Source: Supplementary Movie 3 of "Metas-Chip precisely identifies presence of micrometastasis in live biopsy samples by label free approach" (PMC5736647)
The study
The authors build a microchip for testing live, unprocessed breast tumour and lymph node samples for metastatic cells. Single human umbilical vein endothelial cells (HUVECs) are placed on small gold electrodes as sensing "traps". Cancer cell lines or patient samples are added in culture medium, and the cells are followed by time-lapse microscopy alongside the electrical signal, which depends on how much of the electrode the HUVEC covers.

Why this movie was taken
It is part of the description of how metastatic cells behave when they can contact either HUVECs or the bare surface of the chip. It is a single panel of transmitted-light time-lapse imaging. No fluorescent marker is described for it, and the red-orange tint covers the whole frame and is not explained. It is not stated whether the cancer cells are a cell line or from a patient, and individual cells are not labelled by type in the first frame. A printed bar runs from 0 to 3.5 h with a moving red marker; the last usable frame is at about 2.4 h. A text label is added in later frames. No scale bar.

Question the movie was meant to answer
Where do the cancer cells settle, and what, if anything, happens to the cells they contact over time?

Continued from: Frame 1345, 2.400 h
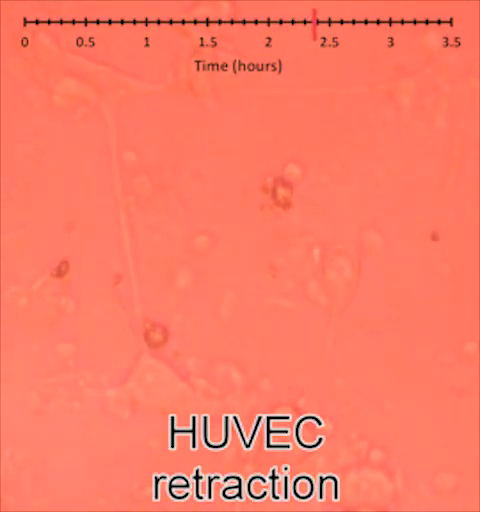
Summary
HUVECs stay spread by balancing actin protrusion and integrin adhesion against myosin tension, so their footprint can change even without cancer-cell contact. In this movie, sparse HUVEC-like cells remodelled from the start (0–0.35 h), before the labelled metastatic cell appeared at about 0.4 h on the clock. That cell stayed beside a branched HUVEC until about 0.85 h, then moved about three diameters down its process to a notch between two HUVECs by about 1.1 h. It remained there as a smooth sphere until about 1.9 h, moving with them while one HUVEC rounded and the other re-spread.

At about 1.95 h the branched cell's process attached at or beside it, its rim briefly turned spiky, and the HUVEC pair lost its clear border. By 2.4 h it was round again, carried sideways at the end of that taut process, with a steep triangular HUVEC beneath it. The rest of the recording tests that link: at about 2.57 h the cell sprang roughly two diameters back along the line of the process within half a minute, while the process shortened and the HUVEC below stayed put and later lost its point. The cell then lay clear of that HUVEC until about 2.85 h, returned to its top by 2.9 h and rode on it, still round, to 3.5 h.

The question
The movie answers this partly. The one labelled metastatic cell settled at a HUVEC process and then at a contact between HUVECs (1.129–1.779 h), and after springing free it came back to a HUVEC. That fits preferential attachment, but one cell cannot establish a preference, and the dark cluster, if it contains cancer cells, stayed in the gap.

The touched HUVECs changed shape repeatedly, reaching a narrowed, steep triangular cell (2.079–2.400 h). The authors label these stages invasion and HUVEC retraction. Local retraction is visible, but penetration is not: a cell that springs off whole was not embedded. Re-spreading at 1.393 and 2.207 h leaves net coverage loss unproven up to 2.4 h. Untouched HUVEC-like cells retracted too, so contact cannot be assigned as the cause.

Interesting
First, the attached cell moved with a HUVEC process and recoiled with it (2.079–2.57 h), so HUVEC tension can relocate an attached cell. I am confident of the mechanical link, less so of what generates the force. Blebbistatin should abolish the recoil; membrane labels would show who pulls and which link broke.

Second, HUVEC-like cells retracted and re-spread without visible contact. In the paper's companion movie with healthy-donor white cells, most HUVECs stay spread but still reshape, and one rounds into a sphere, divides and re-spreads, so rounding alone does not report metastatic contact. In other cells, partial loss of substrate adhesion alone triggers actomyosin-dependent rounding (PMC10165398). HUVEC-only and conditioned-medium controls with the electrode signal would measure the sensor's background.

Third, identity is open. The labelled cell never spreads and is only about 0.4 times the diameter of the large rounded cell. One modelling paper uses about 12 µm for MDA-MB-231 cells and 6.6 µm for B lymphocytes (PMC12649988), but without a scale bar I cannot place it. A tumour marker against CD45 would decide. The large cell itself stayed spherical from about 0.9 to 1.8 h, then shrank by about a sixth in diameter and became lobed, smooth and knobbly without clearly dividing, and later lay among round bodies. Blebbing or injury is now likelier than mitosis, at low confidence; a chromatin reporter with a caspase dye would distinguish them.

